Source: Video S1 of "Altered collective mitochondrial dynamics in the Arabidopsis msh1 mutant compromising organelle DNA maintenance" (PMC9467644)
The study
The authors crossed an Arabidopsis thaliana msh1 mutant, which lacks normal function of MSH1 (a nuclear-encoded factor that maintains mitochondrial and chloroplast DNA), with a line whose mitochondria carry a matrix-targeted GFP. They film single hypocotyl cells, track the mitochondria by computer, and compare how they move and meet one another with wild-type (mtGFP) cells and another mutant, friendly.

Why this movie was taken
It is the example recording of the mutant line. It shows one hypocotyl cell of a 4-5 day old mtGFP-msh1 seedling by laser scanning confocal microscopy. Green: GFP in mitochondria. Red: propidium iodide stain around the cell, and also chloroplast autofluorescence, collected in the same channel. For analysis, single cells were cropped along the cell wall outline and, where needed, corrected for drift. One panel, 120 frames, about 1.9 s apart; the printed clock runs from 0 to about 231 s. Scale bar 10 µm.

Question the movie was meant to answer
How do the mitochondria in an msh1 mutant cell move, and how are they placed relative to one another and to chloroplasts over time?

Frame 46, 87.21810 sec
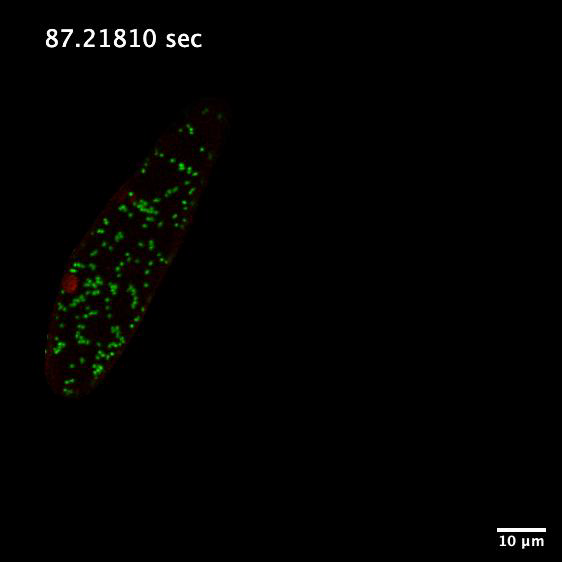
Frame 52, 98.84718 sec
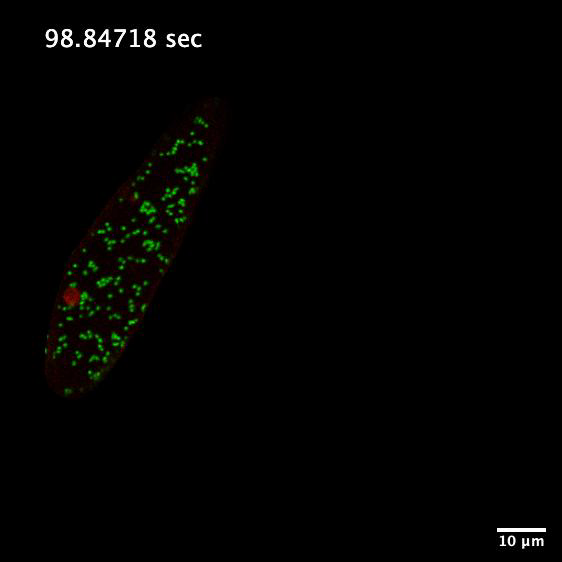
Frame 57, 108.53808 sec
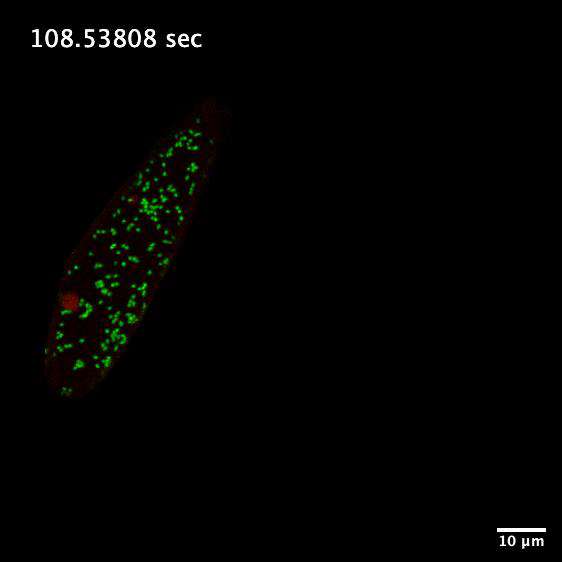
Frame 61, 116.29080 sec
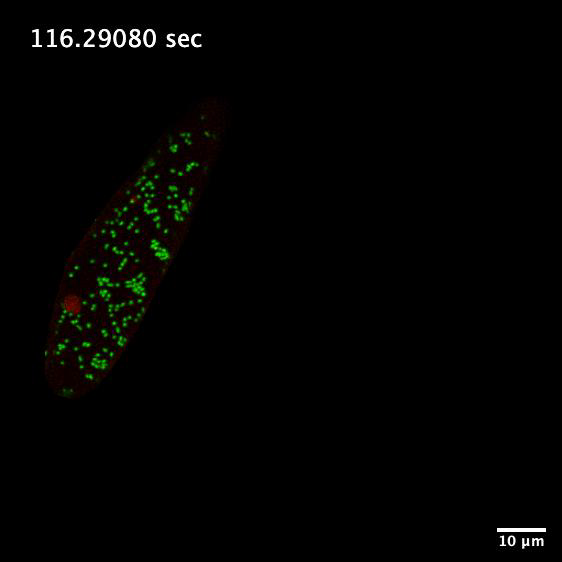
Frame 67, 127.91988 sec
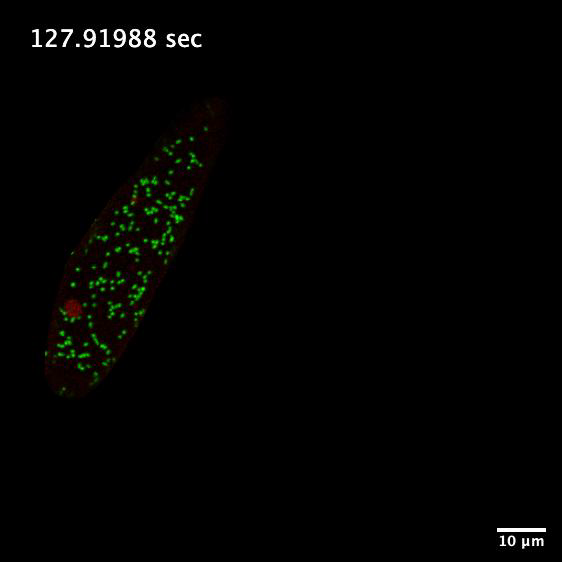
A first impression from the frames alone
One chloroplast makes a long, saltatory run while a small plastid in the same cell stays fixed. Seen: the lower chloroplast is nearly still for about 80 s, then travels roughly 22 µm to the lower end. It pauses, turns inward, then heads back toward the tip, fastest at about 207-211 s (roughly 0.6 µm/s by eye). The small autofluorescent body in the upper half stays within about 1-2 µm throughout, and the cell outline hardly moves, so sample drift does not explain the run. Mitochondria around the chloroplast move in many directions, and at 153-161 s a cluster is left behind, which argues against bulk flow carrying everything. Known: plant chloroplasts relocate on chloroplast-actin under phototropin control, usually more slowly than the late burst; streaming can be faster. Inference: the slow early creep and the late burst may be two modes, light-driven relocation followed by capture in a streaming strand. The scanning laser itself could be the trigger, with the 80 s as a response delay. The background describes chloroplasts only as landmarks.

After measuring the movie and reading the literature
Chloroplast runs down cell; near mitochondria partly follow
In one stem cell of one mutant seedling, one chloroplast sat nearly still for about 80 seconds and then travelled about 20 micrometres to the cell's end in stops and starts, at a speed already known for small chloroplasts, while mitochondria right beside it drifted the same way more slowly.

Everything here is one chloroplast in one msh1 cell in one movie. There is no control movie, actin marker, light-dose change or z-stack, so cause is inferred and nothing can be credited to msh1.

A hypocotyl cell holds a thin layer of cytoplasm between wall and vacuole, and a chloroplast in it can be parked, pulled along actin, or swept along by moving cytoplasm. The first reader saw one chloroplast wait and then run to the cell's end, and proposed a light response followed by capture in a stream.

The run is real. Two trackers agree to about 0.1 µm. The chloroplast moves 1.4 µm in 80 s, then 20 µm in the next 143 s, while the outline registers within about 0.2 µm, helped by the fixed crop mask. The section does shift in depth, but that cannot produce a 20 µm path. The small red body stays put over the second half; earlier, a larger plastid beside it prevents reliable tracking.

The two-phase story is not established. Fast bouts come near 99, 160 and 209 s, and the mixture test gives opposite answers on linear and log speed. The late burst averages 0.4 µm/s, matching the published 0.39 ± 0.15 µm/s for small epidermal chloroplasts, which also move erratically (PMC10726010). The run is therefore ordinary. Laser triggering is untested.

The reader's refutation test was shared velocity with neighbours, and the answer is intermediate. In fast frames, mitochondria within about 3 µm move along the chloroplast's heading at 0.082 µm/s against its 0.29; 0 of 500 random-site draws did so. Only the innermost shell exceeds its own perpendicular motion. Evidence against simple carriage: the interval is clear of zero in 2 of 3 episodes, the ratio ranges from 0.18 to 0.81, 7 of 118 neighbour tracks ride along, and 25 stay put; static correlation of the surroundings exceeds co-moving correlation. Drag, contact and a shared strand cannot be separated.

The source paper tracked chloroplasts only for a co-localization ratio (Fig S5J) and cites this video for occasional co-localization. Figs 1-5 and S5 show no chloroplast path; the other supplementary figures were read as captions. Influence of one organelle's movement on another is known (PMC13680970).

Verdict: observation confirmed with corrections; absence of whole-cell streaming supported; light trigger and two modes not shown. What is left as new is a single distance profile of partial mitochondrial co-motion.

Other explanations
1) Bulk streaming carrying everything as the sole driver: about 8%. Against: mitochondria beyond 6 µm show no shared velocity, and most near ones lag. For: in frames 47-56 neighbours reach 81% of its speed (37 steps), so local streaming may dominate there.

2) Laser-triggered phototropin/chloroplast-actin relocation with an 80 s delay: about 12%. For: 488 nm scanning; blue light moves epidermal plastids and chloroplasts. Against: one onset, no dose change; it left a side wall and went to the cell end; the burst of 24 µm/min is above usual photorelocation speed (general knowledge, not checked in an opened paper). Untested rather than refuted.

3) Two successive modes, slow relocation then capture in a strand: about 3%. Fast and slow bouts alternate from the start of the run; mixture test equivocal.

4) Section tilt or drift making an apparent path: about 2% for the run. No z-stack exists; 20 µm is about four or more times the chloroplast's width, and the outline is steady. It may account for a micrometre or so at either end.

5) Towing by the nucleus: about 5%. No nuclear marker; a mitochondria-free area appears beside it in some co-moving averages but not throughout.

6) Measurement rival for the mitochondrial co-motion: colour bleed in compressed video. Unlikely, since the correlation peak lies at one quarter of the chloroplast's step and bleed would give the full step, but raw data are not available. Linking is capped at about 2 µm per step, so fast mitochondria are missed.

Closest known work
Nearest for the run: PMC10726010 (opened). Arabidopsis epidermal chloroplasts, with hypocotyl cells among those imaged: 0.39 ± 0.15 µm/s, erratic, asynchronous, linked to ER; larger sub-epidermal ones 0.22 ± 0.10. Same: speed range and intermittency, so the run itself is not new. Differs: no mitochondrial velocity measured against a moving chloroplast in the passages read.

Nearest for the co-motion: PMC13680970 (opened). In tobacco leaf epidermis, altering one organelle type's motion affects others; hydrodynamic, contact and actin-bundling explanations. Left as new: a distance profile of mitochondrial velocity around one moving chloroplast, n = 1.

PMC8137707 (opened): motile epidermal chloroplasts in immunity that support movement of other organelles.
PMC5815851 (opened): stromule-directed chloroplast movement, also at steady state; no stromule marker here.
PMC4911103 and PMC4853393 (opened): blue-light chloroplast-actin movement, including epidermal plastids and nuclei.
PMC8136767 (opened): same group's wild-type study; models hydrodynamic coupling between mitochondria; chloroplasts as landmarks.
PMC7935954 (opened): mitochondria wiggle on mesophyll chloroplasts.
PMC13622113 (opened): nothing relevant in the passage found.
Barton et al. 2018 (cited in PMC10726010; not opened) may well describe such runs.

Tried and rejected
Sample drift as cause of the run (outline registration with shift control): rejected. Two clean speed modes (mixture BIC): not established. Whole-field streaming: rejected. Rigid carriage of neighbours (co-moving correlation below static; 7 of 118 riders): rejected. Fully independent neighbours (0 of 500 random draws; asymmetry 0.15 against -0.03, sd 0.04): rejected for the nearest shell only. A fixed drag ratio (0.18-0.81): not supported. A towed nucleus: no consistent void. Upper chloroplast as a fixed reference: rejected. Not run because no data exist: light dose, phot mutants, latrunculin, wild type, z-stack.

